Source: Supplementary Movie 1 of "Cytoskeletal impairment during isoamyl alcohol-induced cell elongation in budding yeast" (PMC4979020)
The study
The authors grow haploid Saccharomyces cerevisiae with or without isoamyl alcohol (IAA), a fusel alcohol already known to induce filamentous growth, and examine tubulin, actin and the proteins that link them.

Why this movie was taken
It is one of a pair, with and without IAA, following microtubules in living cells of strain BY23323. Tub1-GFP (alpha-tubulin) is the only marker, shown in greyscale; it reports spindle and cytoplasmic microtubules. Cells were pre-cultured for 16 h in liquid medium with or without 0.25% IAA, then filmed on YPD agar with or without 1% IAA. The supplement lists this movie as the one with IAA, but the paper's text is not consistent with the supplement's ordering for another pair, so the treatment is not certain. Single small panel, one image every 2 min; the printed clock runs from -36 to 180 min. What time zero marks is not stated, and no scale is given for the movie.

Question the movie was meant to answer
How do the spindle and cytoplasmic microtubules behave over time in a budding cell under this condition, including their position, orientation and length?

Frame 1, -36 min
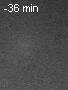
A budding yeast cell builds all its microtubules from two spindle pole bodies embedded in a nuclear envelope that never breaks down. Nuclear microtubules form the spindle that separates the chromosomes; cytoplasmic ones probe the cortex and pull the spindle to the bud neck and along the mother-bud axis. In unstressed yeast, Kar9 guides microtubule ends along actin cables toward the bud, and dynein then draws the spindle through the neck. A short spindle normally forms before anaphase, lengthens several-fold to span mother and bud, and disassembles at mitotic exit. Tub1-GFP joins this polymer, so a line or dot reports assembled microtubules and diffuse haze mostly free tubulin. The movie asks whether spindle placement, alignment and elongation keep their usual order and pace; whether this cell was exposed to isoamyl alcohol is uncertain.

At -36 min the cell shows no spindle, pole-body focus or cytoplasmic microtubule that I can distinguish; there is at most a very faint, diffuse brightening near the middle of the field, with no clear cell or bud outline. That could mean depolymerised microtubules, but a cell out of focus or a signal too weak for this noisy, compressed image explains it equally well, so its cell-cycle stage cannot be assigned yet.

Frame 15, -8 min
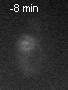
The cell gathers its microtubules in one compact array near the budding end, and this array probably becomes a short spindle while the bud emerges; there is no anaphase elongation. From -34 min Tub1-GFP marks a sharp focus, off-centre toward one end and side of a faintly outlined oval cell, as expected for a pole body with short microtubules. At -16 and -14 min the focus has widened into a short bar lying across the cell, which fits two separated poles, although two bundles at one pole could look similar.

A cytoplasmic microtubule runs from the focus toward the budding end, faintly at -34, -28 and -24 min and clearly at -20 min. A small, faint bulge lies beyond that end by -16 to -12 min and is probably the bud. Such microtubules could hold the array there, probably through Kar9, which is not labelled.

The broad, ringed glow at -8 min is most simply the same array out of focus, since the signal blurs and sharpens repeatedly before it. Disassembly need not be invoked, and the blank start at -36 min was probably also defocus.

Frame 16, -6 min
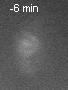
The cell shows no resolvable change in its microtubules over these two minutes. Tub1-GFP still gives one broad glow at the same off-centre site, with no bar extending along the cell and no second focus, so nothing suggests that anaphase elongation has begun. The glow is even more diffuse than at -8 min, which fits an array lying further out of focus.

Depolymerisation could also replace a sharp focus with haze, because yeast microtubules can shorten within a minute or two and release tubulin into the cytoplasm. However, the brightness rises outside the cell as well, so it cannot be read as freed tubulin. The persistent local glow probably means the pole body or short spindle is still assembled there, but its length and orientation cannot be judged. The faint streaks around it are too close to the noise and compression pattern to call cytoplasmic microtubules.

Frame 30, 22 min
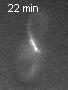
The cell lengthens its short spindle nearly twofold before anaphase and swings it toward the mother-bud axis, keeping it in the mother near the neck. From -4 to 4 min Tub1-GFP marks a compact bar lying steeply across the axis; by 12 min it is tilted the other way, by 18 min nearly aligned, and by 22 min tilted again, so alignment is not yet held. The bar's quick return at -4 min, at much the same tilt as at -14 min, supports defocus, not disassembly, at -6 min.

By 22 min a long cytoplasmic microtubule runs from the bud-facing pole into the faintly outlined bud, with fainter traces from 8 min, and a short one leaves the other pole. Cortical pulling, through Kar9 or dynein, probably turns the spindle, though neither is labelled.

The bar's projected length grows about 1.8-fold from -2 to 18 min and is level from 18 to 22 min; its shortness at 8-10 min is probably tilt out of plane. Yeast spindles arrested in S phase are shorter than metaphase ones [PMC2577889], so this could be the normal growth of a young spindle, partly exaggerated by flattening into the image plane. Without elongation through the neck, it fits metaphase, although the thinner bar at 22 min could herald anaphase.

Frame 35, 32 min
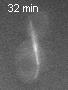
The cell enters anaphase and drives its spindle through the neck, which supports the metaphase reading at 22 min. The bar becomes about 1.4 times longer by 24 min and swings onto the mother-bud axis, then keeps lengthening to roughly twice its 22-min length by 28-30 min, with little net gain to 32 min. Defocus at 26 and 28 min makes the pace approximate. If the thin arm in the bud is also spindle, rather than a cytoplasmic microtubule, total length is nearer threefold. In wild-type yeast, a fast phase attributed to sliding of the two half-spindles gives way to a slower one after a pause of 2-4 min [PMC3769316]; the plateau here could be that pause or simply tilt.

By 30-32 min Tub1-GFP is brightest near mid-spindle, probably where opposing microtubules overlap, with thinner arms on either side. One pole now appears to lie in the bud, though most of the spindle remains in the mother.

Cytoplasmic microtubules extend from both poles: one curves deep into the bud at 24 min, and the mother's reaches its far end, bending there at 32 min. Cortical dynein could pull on them to help centre the spindle across the neck.

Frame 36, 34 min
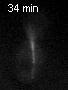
The cell holds its anaphase spindle across the neck and shifts it sideways toward the middle of the mother, with no sign of disassembly. The part near the neck, the mother pole and the far part of the mother's cytoplasmic microtubule all move the same way by similar amounts, so this is mostly displacement with little rotation. The cell outline moves less, so whole-cell drift explains only part of it.

The mother half still runs unbroken from near the neck to a pole at almost the same depth in the mother, so that half has gained no clear length. Toward the bud the spindle turns diffuse; that part probably tilts out of focus, so total length cannot be measured. Tub1-GFP looks dimmer everywhere, but the background darkens too, so this is not evidence of lost polymer.

The mother's cytoplasmic microtubule still reaches the far end, but its bend has nearly straightened. Cortical dynein pulling on it could move the spindle, as could release of a compressed microtubule or rotation of the cell out of plane; one interval cannot separate them.

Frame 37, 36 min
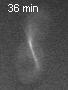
The cell keeps its anaphase spindle through the neck and now pivots it by at least 10 degrees. The mother pole swings back toward the side cortex beside which it lay at 32 min, reversing the shift of 34 min, while the part near the neck moves the opposite way and the mother's faint outline stays roughly in place. Whole-cell drift therefore cannot explain the movement. A back-and-forth motion fits changing cortical pulls better than the one-way recoil of a bent microtubule.

Tub1-GFP marks a bright spot partway down the mother, probably the pole, and neck-to-spot length is almost unchanged. The dimmer segment beyond it is probably a cytoplasmic microtubule aimed at the side cortex and no longer seen reaching the far end. Dynein pulling there while the microtubule shortens would fit, but so would tilt out of focus. If that segment is spindle instead, the mother half has lengthened.

The bud half remains blurred, and the overall brightening includes the background, so neither shows polymer change.

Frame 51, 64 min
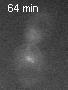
The cell disassembles its anaphase spindle and returns to compact arrays, as expected at mitotic exit. At 40 min Tub1-GFP marks a straight spindle, thin through the neck and thicker in the mother; at 42 min only a faint thread links mother and bud, and by 44 min it is gone. Anaphase therefore lasted roughly 18-22 min, similar to unstressed yeast. A blurred glow persists in the bud, probably its own pole out of focus, which argues against the whole spindle having slipped back into the mother.

The mother keeps one array near the neck, edging closer to it until 54 min and backing away by 62 min. It changes shape every few minutes: a bar along the cell axis at 44 min, across it at 46 min, along it again at 48 min, a spot at 50 min and a bar across it at 60 min, when a cytoplasmic microtubule runs from one end deep into the mother. Such rapid turning fits microtubule bundles probing the cortex from one pole body, with changing tilt explaining the spot, although by 60 min an early new spindle is possible; the poles are unlabelled. Dimming at 64 min is probably defocus, and the two small foci there do not establish two poles.

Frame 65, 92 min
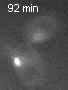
The mother starts a new cycle ahead of its daughter, moving its array to the side cortex beside the old neck and probably building a new spindle there. At 68 min a cytoplasmic microtubule reaches that shoulder, and the array follows mostly between 66 and 72 min. At 76 min a thin microtubule extends past the mother's outline there, and a faint bulge, probably a new bud, is visible from then on. Haploid yeast normally bud next to the last site, and Kar9 or dynein pulling could supply the movement.

Total Tub1-GFP in the mother's array rises gradually, by about a third between 64-72 and 86-96 min, while the daughter's hardly changes. Microtubules are therefore probably accumulating, although focus varies and the brightest points are saturated; the dim spot at 74 min is only a blurred frame. By 92 min the array is a short bar with a thin microtubule pointing budward, fitting a short spindle not yet aligned. The bars at 70-72 min could be an earlier spindle or a bundle leading into the cortical microtubule.

The daughter keeps its own dim array near the old neck, confirming that it inherited a pole. At 84 min alone this sharpens into a short tapered bar, probably a cytoplasmic bundle in focus, though a brief view of a spindle is not excluded. Its lag fits the longer G1 of daughters [PMC2756959], but defocus limits that comparison.

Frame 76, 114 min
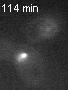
The mother holds a short, pre-anaphase spindle beside the new bud and keeps turning it without achieving lasting alignment. Tub1-GFP marks a bar at 92 and 96 min, tilted opposite ways, then a compact bright spot at 100-106 min and a bar again at 110 min. Because the spot stays bright, the spindle was more likely tipped toward end-on than dismantled, though blur contributes. It gains no sustained length, so anaphase has not begun. The haze beyond the shoulder fits a growing bud.

By 110-114 min the spindle lies across the apparent bud axis and has shifted inward toward the old neck. A fainter arm from its outer end curves toward the side cortex; it could be a cytoplasmic microtubule or an out-of-focus part of the spindle. Changing pulls on such microtubules probably turn the spindle, and a checkpoint normally delays mitotic exit, not anaphase onset, when it is misplaced.

The daughter's dim array drifts away from the old neck without forming a resolvable spindle, but blur leaves its stage open.

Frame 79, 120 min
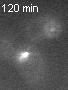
The mother holds its short spindle across the apparent bud axis instead of continuing to turn it, and anaphase elongation has still not begun. The Tub1-GFP bar keeps nearly the same tilt throughout. It is about a fifth longer in projection than at 110-114 min and holds that length from 116 to 120 min while its width changes, so its sharper look at 118 min and plumper look at 120 min are focus rather than growth and shortening.

The fainter arm at the bar's outer end stays attached, nearly in line at 118 min but angled again at 120 min. This bend favours a cytoplasmic microtubule bundle contacting the side cortex, although a defocused spindle half remains possible. A thin, probably cytoplasmic microtubule leaves the opposite end at 118 min, pointing toward the old neck. Opposing cortical contacts could hold the spindle in place, though the forces are not visible.

The daughter keeps one small array, clearer from 116 min and without a resolvable spindle. Its surrounding haze shifts with it, so the earlier drift from the old neck may partly be movement of the whole daughter.

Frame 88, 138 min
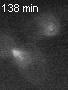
The mother ends the brief hold and swings its spindle onto the mother-bud axis, keeping it there while anaphase remains unproven. The Tub1-GFP bar rotates about 50 degrees between 120 and 124 min, passing through an intermediate tilt at 122 min, so that one end faces the hazy new bud and the other points into the mother. It then rocks only modestly and lengthens slowly, by about a fifth to 134 min, so it is probably a metaphase spindle; its longer look than at 120 min may reflect tilt. At 132 min thin cytoplasmic microtubules leave both poles, one budward and one into the mother. Opposing cortical pulls, probably through Kar9 or dynein, could maintain this alignment.

At 136-138 min the bar blurs into a wedge, brightest toward the bud, with a fan trailing into the mother. The budward end has shifted toward the bud, which could mean neck entry or early anaphase, but defocus prevents a length measurement and also explains the dimming better than disassembly.

The daughter keeps one small array, alternately sharp and ringed with focus, and shows no resolvable spindle. From 126 min its total Tub1-GFP is about twice that before 116 min; sharper focus probably contributes, but new microtubule assembly, even a spindle hidden by blur, could too.

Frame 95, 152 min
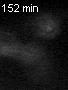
The mother probably enters its second anaphase, first drawing the spindle toward the new bud and then elongating it. At 140-142 min Tub1-GFP shows a thin cytoplasmic microtubule running budward from the bright end, which keeps advancing through 144 min. This makes the shift at 136-138 min look like real movement toward the neck, and dynein pulling on that microtubule could drive it. By 146 min the compact wedge has become a long, dimmer band from the bud side into the mother, roughly twice the earlier bar and already cut by the edge of the field. Sliding of interpolar microtubules would explain this, though a short spindle trailing a defocused cytoplasmic bundle remains possible.

The band sharpens a little at 148 min and blurs again at 150-152 min, so neither final length nor disassembly can be judged; the daughter and background dim too. Onset near 144-146 min puts the two anaphases about two hours apart, slow for unstressed haploids in warm, rich medium, but temperature and light exposure are unknown. The daughter still has one small array and no resolvable spindle, and the gain in its signal is gone from 142 min as it blurs.

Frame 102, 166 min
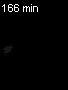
The mother completes its second anaphase and probably disassembles the spindle, making the earlier anaphase reading firmer. At 154-156 min Tub1-GFP marks one long, gently bent bar from the bud side into the mother, and by 156 min a thin cytoplasmic microtubule curves from its mother end deeper into the cell. At 158 min the middle is already weak, and by 160 min it has faded to a barely visible trace between a bright bud-side focus and a fainter mother-side streak, as expected when interpolar microtubules depolymerise at mitotic exit. Onset near 144-146 min implies an anaphase of roughly 10-16 min, though a tilted, intact spindle is not excluded and these frames are so dark that weak signal is lost.

From 160 to 164 min the bud-side focus moves toward the mother while the daughter barely shifts, so field drift is not the cause. It is probably a pole returning toward the neck, as the mother's array did after the first division.

The near-blackout at 166 min includes the daughter and is probably defocus or reduced signal, not microtubule loss. The daughter still showed no spindle before then.

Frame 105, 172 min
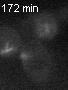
The mother and its second daughter have left mitosis, each now with its own microtubule array. At 170 min Tub1-GFP marks two separate foci on either side of the newer neck with no spindle between them. This makes the disassembly inferred at 160 min much firmer, and the rapid recovery confirms that the 166 min blackout was not microtubule loss. The mother's array sits at its shoulder beside that neck, repeating the return seen after the first division; cytoplasmic microtubules probably draw it there.

In the second daughter, the compact focus at 170 min becomes a bar with a side arm at 172 min, one end pointing toward the neck and the other away from it. These are probably cytoplasmic microtubules radiating from one pole body and probing the cortex. Growth within two minutes is plausible, but changed tilt or focus could also reveal them, and a new spindle so soon is unlikely.

The first daughter still has one weak array and no resolvable spindle, roughly two hours after its own division, so its lag is long.

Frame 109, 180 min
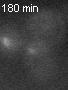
The second daughter keeps one pole-body array in G1 and rearranges its cytoplasmic microtubules within minutes. Its Tub1-GFP bar and side arm shorten to a bright bar at 174 min and a single spot at 176 min. By 178 min one thin microtubule runs from the spot away from the neck and a short one points toward it. Dynamic shrinkage and regrowth fit this, but tilt could mimic them; the single spot argues against a new spindle.

From 176 to 180 min this array retreats from the newer neck while the mother's leaves its shoulder and moves inward. Their opposite sideways movements exceed the shared drift, so cortical pulling or the cells separating after cytokinesis could explain them. The blur at 180 min includes the background and does not show depolymerisation.

The first daughter still has no resolvable spindle. The mother thus completed two divisions with spindles aligning, elongating and disassembling in order; with the treatment uncertain, their pace cannot be credited to isoamyl alcohol.

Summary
A yeast cell divides by turning a short spindle, anchored at two pole bodies, along the mother-bud axis and then elongating it through the neck. Cytoplasmic microtubules link the poles to the cortex, where Kar9 and dynein probably pull, though neither is labelled.

Tub1-GFP showed one compact array from -34 min, with a microtubule toward the budding end clearest at -20 min, then probably a short spindle from -16 min. This tilted back and forth and nearly doubled in projected length by 18-22 min. It aligned at 24 min, reached about twice its 22-min length by 28-32 min (nearer threefold if the faint bud arm is spindle), and broke between 42 and 44 min.

The mother's array moved beside the old neck mainly at 66-72 min and gained signal gradually, probably building a new spindle. This turned, aligned by 124 min, probably elongated from 144-146 min and broke at about 158-160 min, leaving separate arrays in mother and second daughter by 170 min. The first daughter kept one array and built no resolvable spindle.

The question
The movie answers largely. The spindle stays short and reorients repeatedly before anaphase (about -16 to 22 min; 92-144 min), then aligns, elongates (24-42 min; about 146-156 min) and disassembles (44 min; about 160 min). Cytoplasmic microtubules reach into both mother and bud, clearest at 22-32 min, 132 min and 156 min. Order and position look normal, and the first anaphase, roughly 18-22 min, is near unstressed values. Absolute lengths cannot be given without a scale, and defocus limits relative ones.

The paired movie behaves very differently: beside a long bud, its spindle stays short in the mother, rocking near the neck for about three hours, and shrinks to a spot by 170 min without passing through the neck. Isoamyl alcohol is reported to delay nuclear division and cause filamentation through the Swe1 morphogenesis checkpoint [PMC7889121], so that cell looks treated and this one untreated, opposite to the supplement's labels. Two other pairs also show round cells where treatment is listed and, in the Bud6 pair, an elongated cell where it is not. The swap is probable, not proven, with one cell per condition.

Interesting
If the labels are swapped, isoamyl alcohol holds the spindle at a short, mobile stage and blocks its passage into an elongated bud. A Swe1 delay, failed cortical pulling or slow loss of microtubules could explain it; I am fairly sure of the contrast, not its cause. Filming swe1 deletions with and without the alcohol, with a labelled pole body, would test it.

The first daughter shows no resolvable spindle for over two hours after division, while its mother divides again. Prolonged size-controlled G1 or light damage could explain this, but its array was often blurred and roughly doubled in signal at 126-140 min, so a hidden spindle is not excluded. Whi5 localisation and daughter size, compared across light doses, would test it.

The anaphase spindle shifts sideways at 34 min, and its mother pole swings back at 36 min while the near-neck part moves the opposite way, suggesting changing lateral pulls. I am fairly sure of the pivot, less sure that dynein drives it. Three-dimensional imaging with a labelled pole body in dyn1 and num1 deletions would test this.

